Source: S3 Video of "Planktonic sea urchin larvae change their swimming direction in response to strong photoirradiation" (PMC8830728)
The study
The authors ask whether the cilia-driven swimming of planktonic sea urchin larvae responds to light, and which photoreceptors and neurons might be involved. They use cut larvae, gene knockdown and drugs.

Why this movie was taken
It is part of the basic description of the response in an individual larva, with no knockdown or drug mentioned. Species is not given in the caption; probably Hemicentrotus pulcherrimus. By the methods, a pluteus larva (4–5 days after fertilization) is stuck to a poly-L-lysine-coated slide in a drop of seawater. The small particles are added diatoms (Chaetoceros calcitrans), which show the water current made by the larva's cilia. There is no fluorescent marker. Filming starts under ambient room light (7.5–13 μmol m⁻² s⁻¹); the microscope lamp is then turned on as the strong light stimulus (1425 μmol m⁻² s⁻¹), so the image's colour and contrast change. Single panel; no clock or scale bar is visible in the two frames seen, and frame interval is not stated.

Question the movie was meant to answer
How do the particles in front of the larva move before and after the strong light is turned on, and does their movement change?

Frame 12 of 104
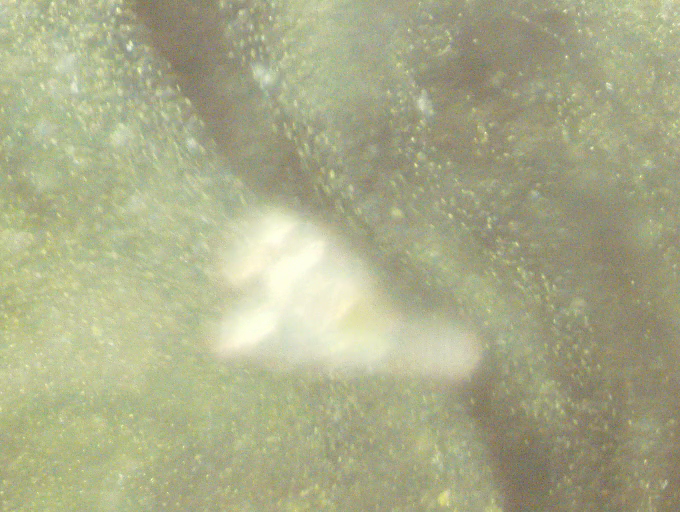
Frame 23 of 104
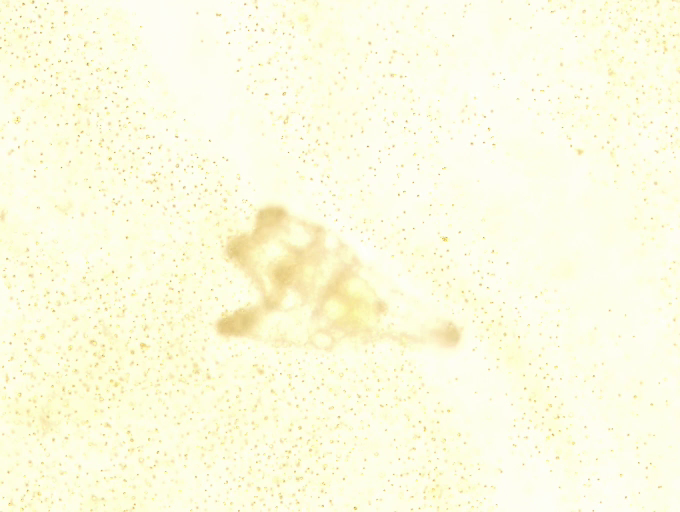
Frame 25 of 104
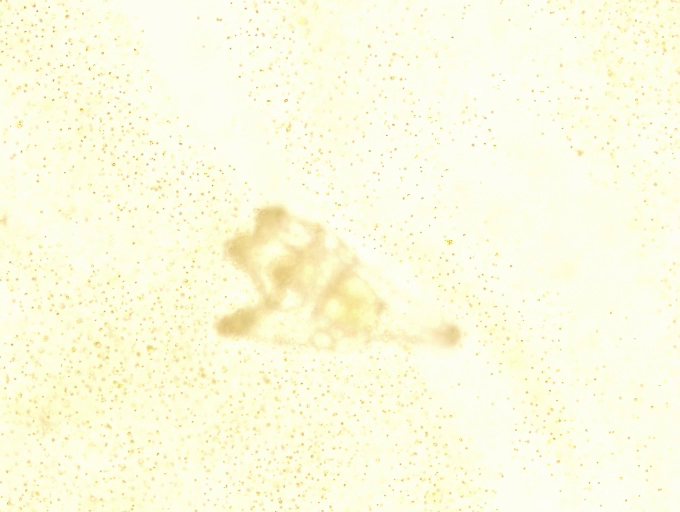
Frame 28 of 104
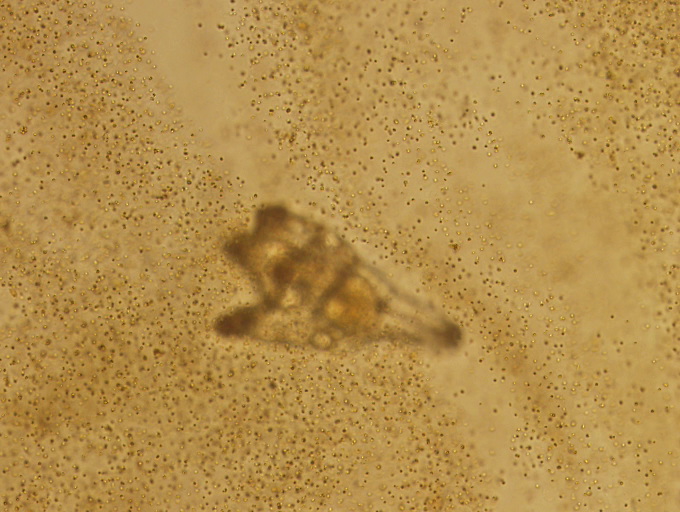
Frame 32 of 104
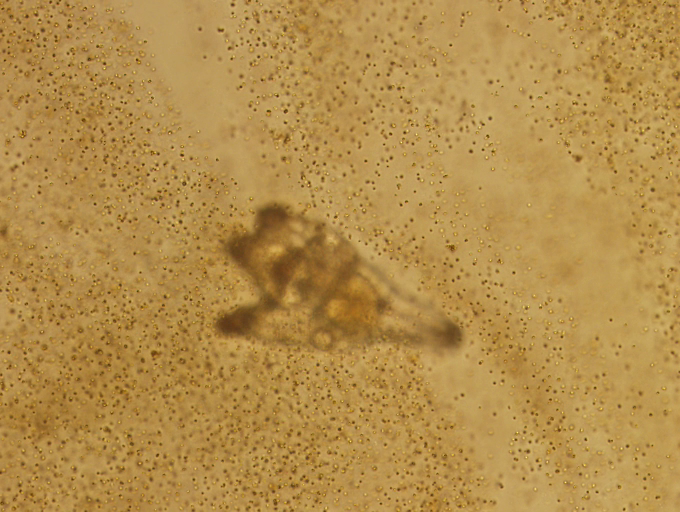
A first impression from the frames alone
Delayed but abrupt reversal of the ciliary current after strong light. Seen: after lamp onset at about 12-13 the current still ran rearward at 23-27, collapsed between 27 and 28, and ran away from the arms from 28-29 onward. The long delay and the one-to-two-frame switch look like a threshold decision by a neural pathway, not a graded slowing of cilia. Known: echinoderm larvae can coordinate ciliary reversals neurally. Inference: photoreceptor input builds up or passes through several steps, then flips the whole band nearly together. The collapse coincides with a camera exposure change, so its exact timing needs care.

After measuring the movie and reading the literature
Larva's current stops suddenly, then slowly reverses
In one sea urchin larva, the water current kept running toward the arms for about a second after a strong light came on, stopped within two or three video frames, paused for about two frames, and then built up backward over roughly half a second or more.

First, what is not tested. This is one event in one larva, at one light dose. Cilia and neurons are not visible, no second normal larva was supplied, and the camera was blind in frames 14-22. A threshold decision therefore cannot be shown, and slowing before frame 23 cannot be excluded: per-frame speed had fallen to about 0.6 of its pre-light value, although longer exposures in ambient light could explain that.

What is seen is clear. The larva is stuck down and drifting diatoms report the push of its cilia. At frames 23-26, well after lamp onset in frame 12, water still runs toward the arms in the pre-light pattern (cosine 0.97). Then it stops: 77 of 165 moving sites are below half speed at pair 27 and 139 at pair 28, including 61 of 61 in front of the arms but only 26 of 41 at the right and rear.

The current does not flip in one or two frames. Only 46 of 165 sites run backward at pair 28; 142 do at pair 35. Fitting each frame pair as the forward pattern plus a uniform drift makes the sequence plainer: the larva-driven part goes 0.90, 0.31, -0.13, -0.09, then falls gradually to about -0.6. Near and far water change together, so slow spread of momentum is not the reason. Once drift is removed the backward field is close to a mirror image of the forward one, at about 0.64 of its strength. That overturned my first impression of a partial reversal, and a late surge near pairs 53-54 proved to be drift.

The coincidence with the 27/28 exposure step is not the cause. The later step breaks nothing, and in the Opsin2 morphant none of 61 post-light pairs drops below half its median flow, exposure steps included. The same particles can be followed across the step.

At about 15 frames per second, taken from the paper's figure, the latency is near 1 s. The source paper already reports stopping and reversal from this movie, a 2 s cut-off for delayed responders, and dependence on Opsin2. Coordinated arrest and reversal in plutei is older knowledge, under contact and drugs. What remains is a time course: arrest, brief pause, graded reversal. It would be tested by infrared imaging at fixed exposure, graded pulses and many larvae, timing arrest and reversal separately.

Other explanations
1. Exposure-step or splice artefact at 27/28. For: exact coincidence in time. Against: no comparable break at 32/33; in S4 0 of 61 post-light pairs fall below half the median, and its steps at 53 and 57 give 3.85 and 3.03 against a median of 3.41; same particles followed across the step. About 3%.
2. Heating, convection or drift. For: a uniform drift of about (-0.4, +0.8) px/frame does exist, and it changes near pairs 52-55. Against as cause of the stop: the larva-centred component itself goes to zero and changes sign. About 3%.
3. Spontaneous reversal by chance. For: n=1, only 11 pre-light frames. Against: the two-pair change at onset is -3.37 px/frame; the largest of 73 later ones is 1.21, and that one is at the drift change. The pre-light maximum, 2.1, is larger but of uneven frame timing. In the paper about 80% of 26 controls respond. About 5%.
4. Slowing already begun during blank frames. For: per-frame speed at 23-26 is about 0.6 of pre-light. Against: longer ambient frame intervals could give the same. Cannot be decided; about 30%. The latency claim is thus for the final stop, not for the first effect.
5. Build-up is only fluid inertia. Against: near and far fields stay in step, and the fast stop shows the water responds in 2-3 frames. About 8%.
6. Only part of the bands reverses. For: 19/41 right/rear sites reverse in raw flow. Against: drift accounts for much of the asymmetry, fit R2 0.93. About 20%.

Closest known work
PMC8830728 (source, opened): nearest. Same movie, same stop and reversal, 2 s cut-off for delay. Left as new: the time course only (forward until about 1 s, stop in 2-3 frames, about two frames near zero, graded mirror-like reversal).
PMC7017327 (review, opened at passages): coordinated arrests and reversals in plutei and bipinnariae on contact or drugs, cites Lacalli & Gilmour 1990 and Mackie et al. 1969; ctenophore cilia pause before reversing. So stop-then-reverse has precedent; differs in trigger and, for the pause, in animal. The cited primaries were not opened.
PMC5531833 (opened at passages): coordinated ciliary arrests under cholinergic neurons in an annelid larva; no light-evoked urchin reversal.
PMC12630818 (opened at passages): Opsin5 light avoidance in urchin larvae; passages read give no onset kinetics for ciliary reversal.
PMC13245902 (abstract only): light-off ciliary arrest in coral larvae.

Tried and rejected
Exposure/splice artefact: rejected. 
My earlier reading of a spatially partial reversal, drawn from raw cosine -0.60 to -0.70: withdrawn, since removing uniform drift gives -0.89 and R2 0.93. 
My earlier reading of a reversal peak near pairs 53-54: withdrawn, since k stays about -0.6 there while the drift changes. 
Inertia as cause of the slow build-up: not supported. 
Early slowing from the speed ratio: undecidable, ambient frame interval unknown. Whether pre-light frames were blended: no clear sign. 
S4 is time-resampled (repeated frames before light, regular skipped frames after), so its single-frame jumps were not read as biology. 
S1/S2 latency: not measurable.

